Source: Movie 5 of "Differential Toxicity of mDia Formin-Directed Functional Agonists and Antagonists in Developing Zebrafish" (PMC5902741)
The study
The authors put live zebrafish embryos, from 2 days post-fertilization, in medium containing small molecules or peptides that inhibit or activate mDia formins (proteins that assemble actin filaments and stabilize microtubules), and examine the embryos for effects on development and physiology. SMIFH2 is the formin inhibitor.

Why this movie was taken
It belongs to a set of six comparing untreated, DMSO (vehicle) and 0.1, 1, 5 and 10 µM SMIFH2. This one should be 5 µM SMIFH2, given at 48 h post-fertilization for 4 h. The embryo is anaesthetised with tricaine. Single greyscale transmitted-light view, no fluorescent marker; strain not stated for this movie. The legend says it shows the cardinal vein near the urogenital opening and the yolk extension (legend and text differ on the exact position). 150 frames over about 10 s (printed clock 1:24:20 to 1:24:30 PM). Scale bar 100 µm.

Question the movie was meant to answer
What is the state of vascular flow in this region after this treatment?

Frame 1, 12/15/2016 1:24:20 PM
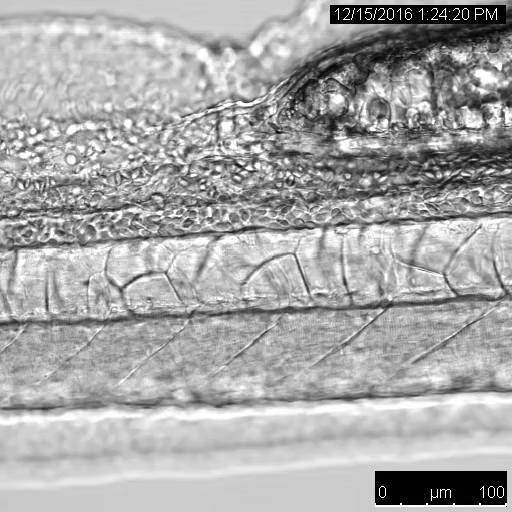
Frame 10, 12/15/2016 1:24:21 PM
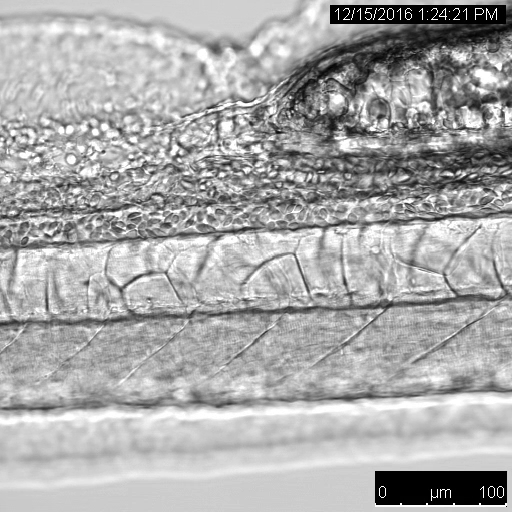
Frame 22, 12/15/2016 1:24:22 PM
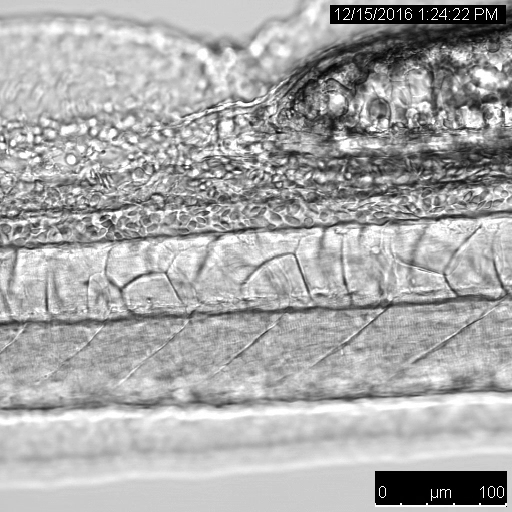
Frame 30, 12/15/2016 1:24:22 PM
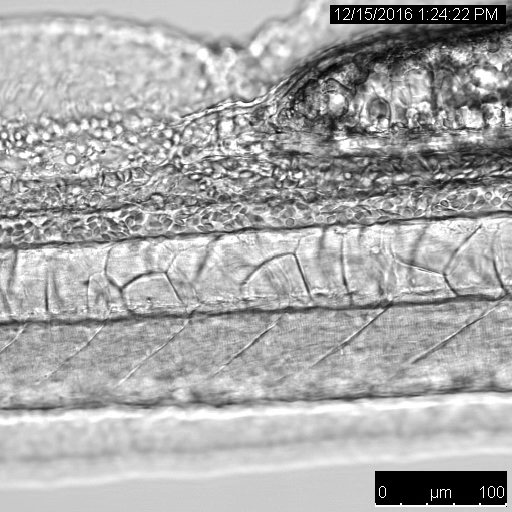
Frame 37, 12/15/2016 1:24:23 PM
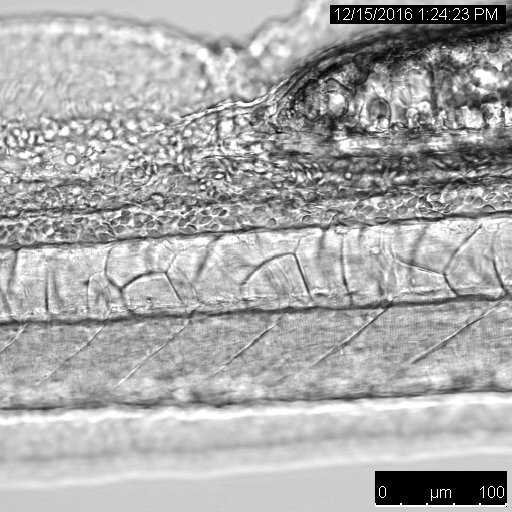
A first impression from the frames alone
Blood flow collapses while the heartbeat stays regular and only slightly slower. Frames: the aortic column advances only about 19 µm per beat (mean near 25 µm per second) at about 81 regular beats per minute, and both venous channels stay open. According to the summary, the four lower-dose or control movies ran at 88-95 beats per minute, with aortic speeds of 55-150 µm per second even in the slowest phase and several hundred in pushes. Flow therefore falls far more than rate, and the drop lies between what should be 1 and 5 µM. Inference: weak contraction, raised resistance or thicker blood is lost before the pacemaker fails. SMIFH2 is known to inhibit several myosins as well as formins, so weak contraction need not mean formin loss. Limits: one embryo per dose, filmed in order of rising dose, all under tricaine.

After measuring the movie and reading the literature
Blood nearly stops while heartbeat stays regular
In the one zebrafish embryo thought to have received 5 µM of the formin inhibitor, blood creeps along at least about seven times more slowly than in four control and low-dose embryos although its pulse is regular and only about one-eighth slower; why is untested, because the heart is not in view.

The cause is untested: the heart is out of frame, there is one embryo per dose, and tricaine time is unknown. What follows is what the pixels show.

In the single embryo assigned to 5 µM, red cells fill the dorsal aorta and creep tailward at about 25 µm/s, surging to 27-38 and easing to 13-19 with each beat and never stopping. Thirteen evenly spaced beats at 80.9 per minute each carry the column 16-21 µm. The slow speed is real: displacement grows in proportion when frames further apart are compared, shuffled frames lose the signal, and the notochord hardly moves.

Four of four embryos from untreated to 1 µM beat at 88-96 per minute with blood so fast that cells can be followed only in the slower part of the beat, at 67 µm/s or more. A cautious lower bound gives mean speeds of 170-240 µm/s and at least 110 µm per beat. Rate is thus about one-eighth lower at 5 µM, but flow at least about sevenfold lower. The 10 µM embryo keeps a regular 70-per-minute pulse with almost no net transport, though some of its rocking may be tissue drift. A separate study reports aortic peaks of 1,700-2,700 µm/s in anaesthetised 2-day embryos.

The observation stands; the interpretation is partly supported. Aorta and both veins slow together and the in-view aorta is not narrow. I favour weak pumping, but resistance or leak elsewhere would look similar, and cell stacks in a vein may be a result of slow flow. Against it, rate falls too, the films ran in ascending dose order, and all rates are below the 120-130 counted by the authors, so 'only slightly slower' holds only against the companion movies. Intersegmental flow did not separate this embryo from 0.1 µM by count. Formin loss and myosin block cannot be told apart; the skeletal-myosin IC50 is about 40 µM.

The paper already says flow was suppressed at 5 µM and nearly halted at 10 µM, citing these movies, mentions 5 µM cardiotoxicity as data not shown, and plots about 70 per minute at 10 µM. It gives no speeds and omits 5 µM from the heart-rate plot. The comparison of flow with rate is new as a number. As biology, a weakly pumping zebrafish heart that keeps its beat is familiar (established knowledge). This is a quantified extension of a reported result.

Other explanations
1. Raised resistance, thicker blood or leak outside the frame, about 23%. For: dense cells, a stack of cells in a vein at frames 20-25, only one moving intersegmental patch. Against: in-view aorta and veins are wide and open; the same signs follow from slow flow itself.
2. Tricaine, handling or one weak embryo, about 20%. For: no replicate; films in ascending dose order, 12:31 to 1:37 PM; unknown time in tricaine; every movie runs at 70-96 bpm while the paper counts 120-130 in controls, so anaesthesia or temperature may depress all of them; MS-222 lowered cardiac readings in an opened study. Against: that study still found 604 µm/s in anaesthetised failing larvae; 4 of 4 companion embryos up to 1 µM flow fast; the paper states the same step.
3. Aliasing, drift or display artefact, under 2%: excluded by checks.

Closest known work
Nearest: PMC5902741 (source, opened): the flow collapse itself, same movies. Left as new: speeds, the 5 µM pulse rate, and that flow falls far more than rate.
PMC8121067 (opened, passages): SMIFH2 inhibits myosins, skeletal IC50 about 40 µM; no heart or flow in passages read.
PMC10218792 (opened, passages): SMIFH2 review; passages read describe no effect on heart or flow.
PMC9251365 (opened, passages): normal 2 dpf aortic peaks about 1,700-2,700 µm/s under tricaine; no drug.
PMC13604212 (opened, passages): isoproterenol heart failure, flow and output under MS-222; different drug, milder.
PMC3597324 (opened, passages): compounds lowering both heart rate and aortic velocity; different drugs, milder.
PMC5959901 (abstract only): zebrafish mutant with weak contraction and dilated ventricle; genetic.
PMC12263155 (abstract only): FHOD3 formin needed for sarcomere integrity; no zebrafish flow in abstract.

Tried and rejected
Aliasing: rejected. Narrowing of the in-view aorta: not seen. Loss of intersegmental flow as its own finding: the map looks reduced in main, but the automatic count of moving columns was 4, 3, 1, 2, 1, 0 from untreated to 10 µM, so main equals 0.1 µM, and focus differs; not claimed. Systolic speed in controls: no reliable correlation peak (z 2-4), so only lower bounds; the control mean speeds printed there are meaningless and unused. Checks failed by a slicing error and were rerun as a check. Not possible here: stroke volume, replicates, tricaine time control, washout.

